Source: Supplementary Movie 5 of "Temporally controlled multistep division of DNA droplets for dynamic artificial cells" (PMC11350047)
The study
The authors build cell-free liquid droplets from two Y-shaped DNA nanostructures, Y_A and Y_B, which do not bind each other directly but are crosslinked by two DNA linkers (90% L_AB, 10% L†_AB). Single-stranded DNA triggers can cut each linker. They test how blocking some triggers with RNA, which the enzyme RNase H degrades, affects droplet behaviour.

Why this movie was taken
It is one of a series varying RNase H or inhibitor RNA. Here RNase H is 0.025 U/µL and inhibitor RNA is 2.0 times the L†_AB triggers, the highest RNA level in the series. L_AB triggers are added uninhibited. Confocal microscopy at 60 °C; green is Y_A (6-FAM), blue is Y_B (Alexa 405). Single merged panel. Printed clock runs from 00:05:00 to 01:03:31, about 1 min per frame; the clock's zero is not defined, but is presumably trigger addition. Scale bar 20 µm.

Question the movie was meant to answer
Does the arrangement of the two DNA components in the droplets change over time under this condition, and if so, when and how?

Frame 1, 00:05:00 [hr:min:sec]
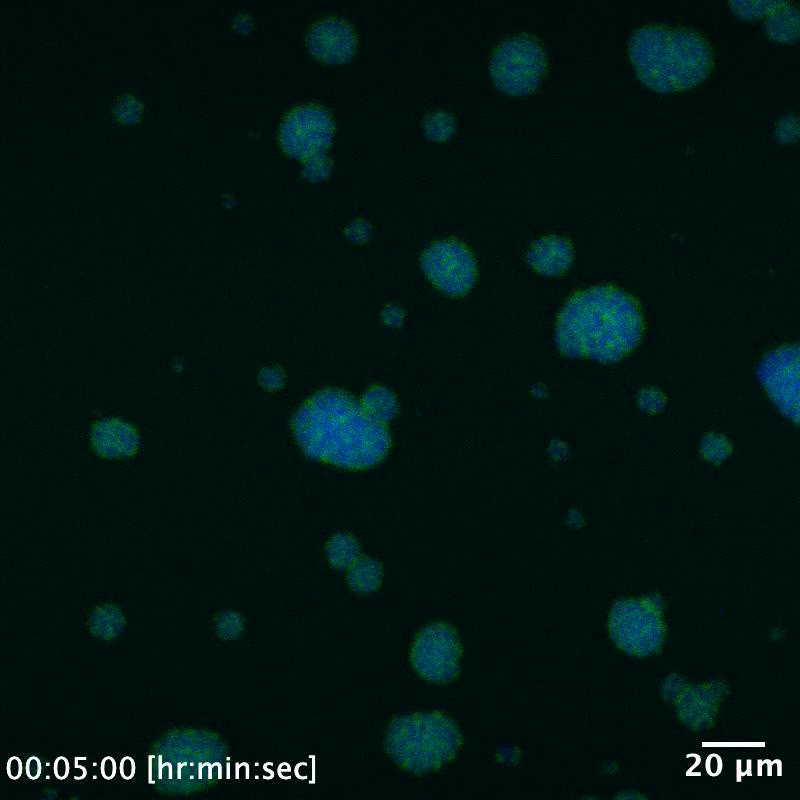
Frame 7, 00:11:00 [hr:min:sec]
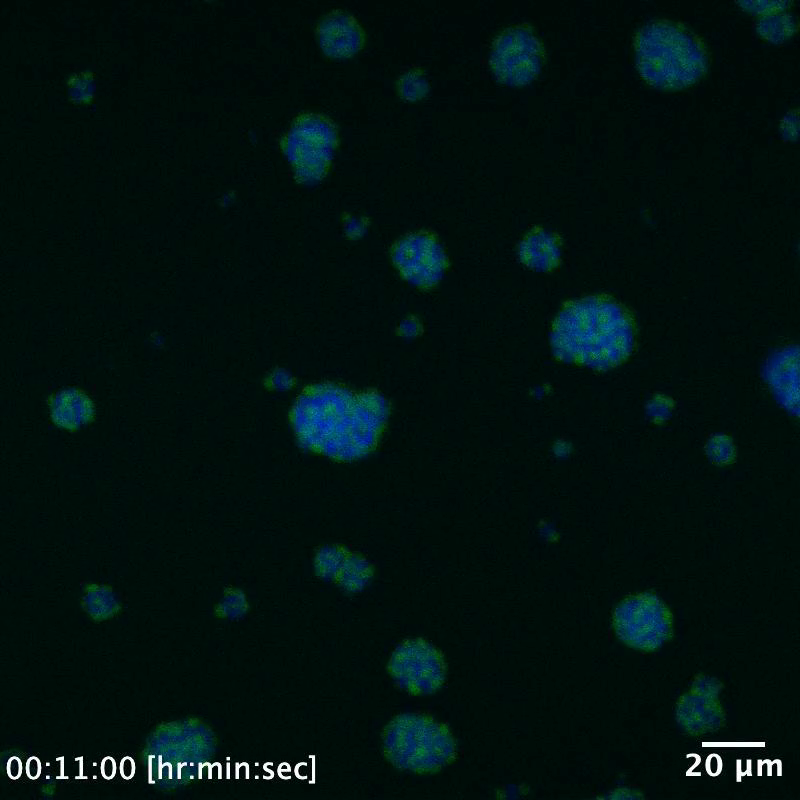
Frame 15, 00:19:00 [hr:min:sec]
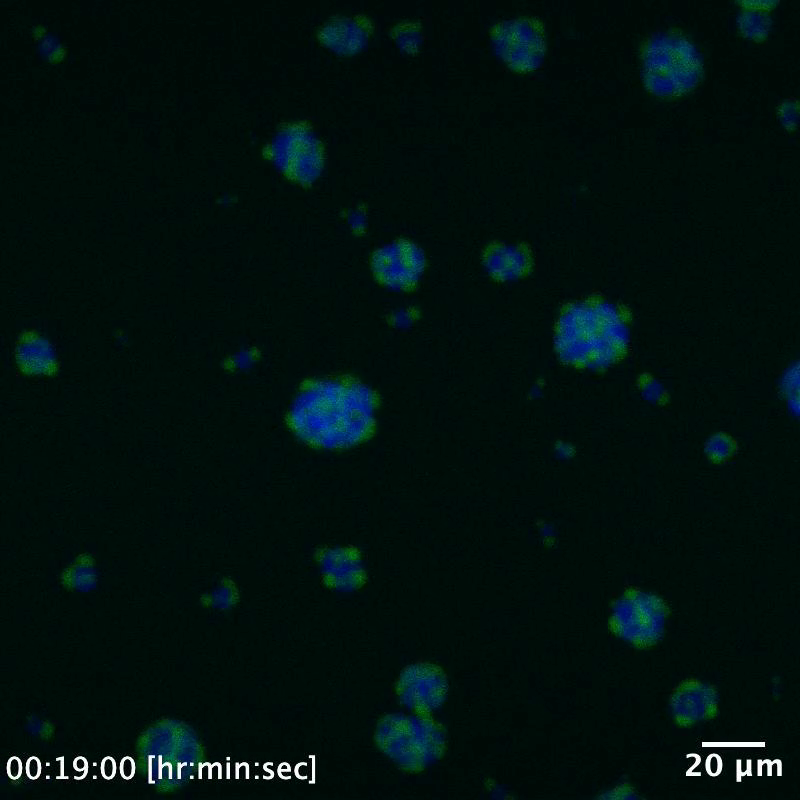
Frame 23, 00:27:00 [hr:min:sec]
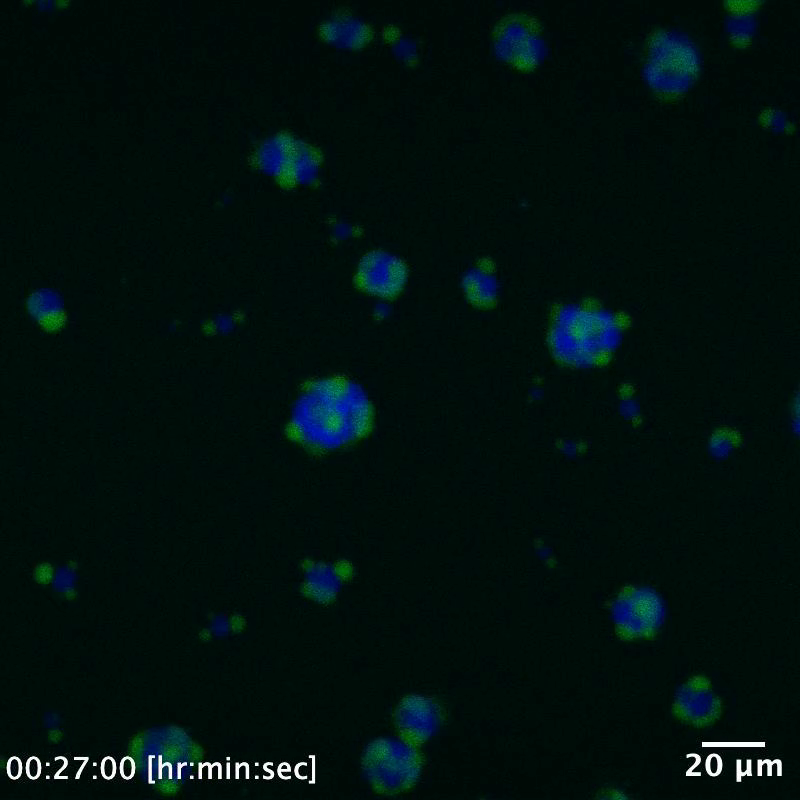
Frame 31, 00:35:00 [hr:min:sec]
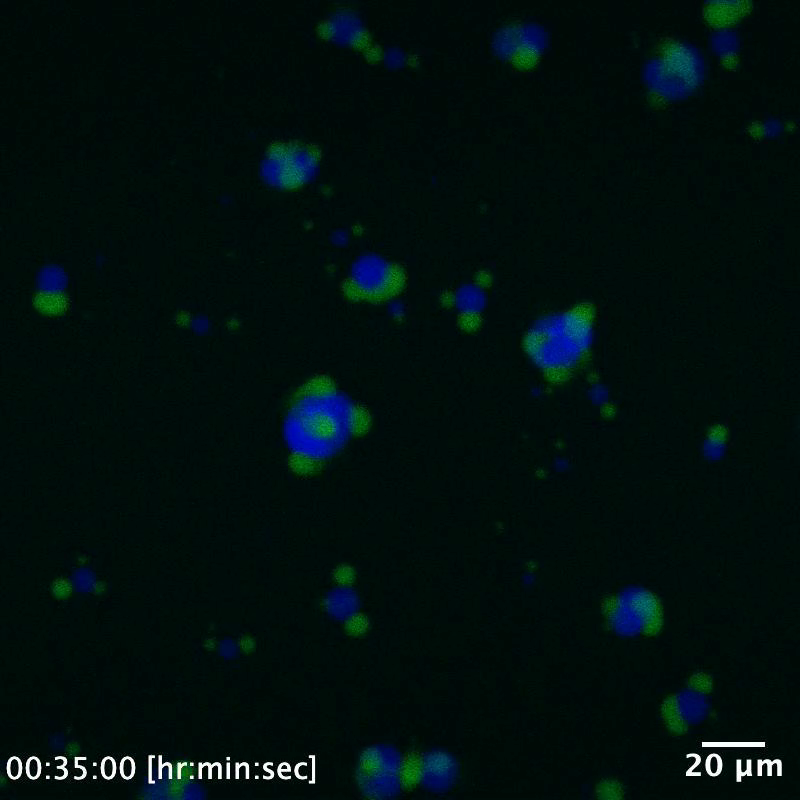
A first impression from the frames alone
Daughter Y_A and Y_B bodies appear to have only about half the volume of their mixed parent. Seen: in three droplets I compared the parent at 5 min, treated as a spheroid, with the cubed diameters of its visible daughter spheres at 63 min. Daughters add up to roughly half the parent in each case, and the mid-sized one even gained a small Y_A bead. Inference: the network may contract as linkers leave and like binds like, or DNA may be lost to the dilute phase. This would make demixing also a density change, which the linker-cutting account does not require. Main alternatives: early droplets flattened on the glass, blur enlarging the early outlines, and Y_A beads lost from view or out of plane. These are by-eye estimates.

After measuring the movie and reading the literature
DNA droplets slowly lose material, dividing or not
Green and blue daughter droplets together hold only about two thirds of the volume of their mixed parent, but droplets in a related movie also shrink when they are not dividing, so slow loss of DNA from the droplets explains this better than tighter packing caused by separation.

Do green and blue daughters carry all the material of the mixed droplet they came from? The first reader judged that they hold about half the volume and suggested contraction.

A deficit is there, usually smaller than half. For the three named droplets half-maximum outlines give about 0.58, 0.55 and 0.75-0.83. Such outlines make small domed spheres look too small: touching daughters appeared 4-5 px apart. A model of spheres in a thick optical section fitted best and closed that gap. Corrected, all 23 clean lineages in four movies fall at 0.80 or below, with medians of 0.68 here, 0.70 in S2, 0.68 in S4 and 0.41 in the long S1. Synthetic divisions with conserved volume came back near 1.

Is the material packed tighter or gone? Dye fell below 0.85 in both channels in 20 of 23 lineages, and the median dye per volume stayed at 1.04. That speaks for loss. It is not uniform: 5 of 23 lineages rose above 1.2, and 4 fell below 0.8, so some densification in single droplets remains possible. Flattened parents would keep their dye and should sag more when large, which is not seen.

Does division cause the loss? The missing test is an uncut droplet given the same dilution; none exists among the movies. The nearest substitute is S6, with a third, red component. There, red droplets that have already separated keep shrinking while round: 4 of 4 tracked, the best resolved from 22.4 to 15.0 px. A blue-green body also shrank while such bodies still looked evenly mixed, and finished daughters shrank. S6 differs in composition and microscope, so it cannot prove the cause here, but it shows that shrinkage needs no ongoing division. Slow loss of DNA to the liquid is therefore the simplest account. Why it happens is untested: dilution by the equal volume of trigger mix, heat, residual triggers and weakened networks are all candidates.

Against this, the background did not brighten and late main-movie daughters hold their size. Green fell more than blue in 22 of 23 lineages, which may be bleaching or quenching.

The paper's Fig. 4 shows the smaller bodies without comment; it plots a pixel-overlap ratio, and peer review page 17 adds only ratios by droplet size. Shrinkage of DNA droplets after strand inputs is known (PMC10907372). What remains is a modest caution: these divisions should not be assumed to conserve volume.

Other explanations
1. Contraction as linkers leave, about 10% as main cause. For: dye per volume rises above 1.2 in 5 of 23 lineages, and the model-based dye in S4 is higher than the aperture value (medians 0.75/0.77 in a check against 0.58/0.72), so part densification is not excluded. Against: dye is below 0.85 in both channels in 20 of 23, and median dye per volume is 1.04, not about 1.5.

2. Flattened parents, about 10%. For: model starting green is lower in the largest main droplet (1.18 at 76 px, 1.46 at 40 px). Against: flattening alone conserves integrated signal; deficit does not grow with size (correlation of V with diameter +0.23); S6 red droplets shrink while round.

3. Daughters lost from view or out of plane, about 10%; affects single lineages (S4 15 and main 12 have low green; the smallest S1 parent at 0.16).

4. Outline blur, below 5% as main cause; correction moves the main median only from 0.65 to 0.68.

5. Bleaching or quenching may lower green further: green fell more than blue in 22 of 23. It cannot change outlines.

6. Loss caused specifically by division or linker cutting, about 12%: see novel case.

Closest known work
Nearest: PMC10907372 (opened). DNA nanostar condensates shrink and dissolve, with area measured over time, when invader strands disable their sticky ends. Same: DNA droplets shrink after a strand input. Differs: one component, dissolution intended; no volume balance across division.

PMC10275875 (opened): nanostar droplets shrink when an enzyme cuts their arms. Differs: monomers are cut; no demixing.

PMC10415743 (review, opened): linker-cutting division; no volume balance in passages found.

PMC7912653 (abstract only): DNA gel beads swell and shrink with strand displacement.

The 2020 DNA droplet fission paper was not found by search and not read.

Left as new: only the volume and dye balance in these division movies.

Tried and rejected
Withdrawn after the second check: 'no net densification' as a general claim (5 of 23 lineages exceed 1.2), and division as the implied cause (S6 red droplets shrink without dividing). Whole-field dye sums were not used: objects enter and leave, and sums dip and recover. Tracking failed in S3. A thin-section model left about 4 px gaps and was rejected. Main lineage 5 lies near the frame top, where the aperture and background are likely unreliable (dye 0.15/0.45, against 0.67/0.73 by model); without it main has three usable dye values. Its removal leaves 19 of 22 lineages with both dyes below 0.85.

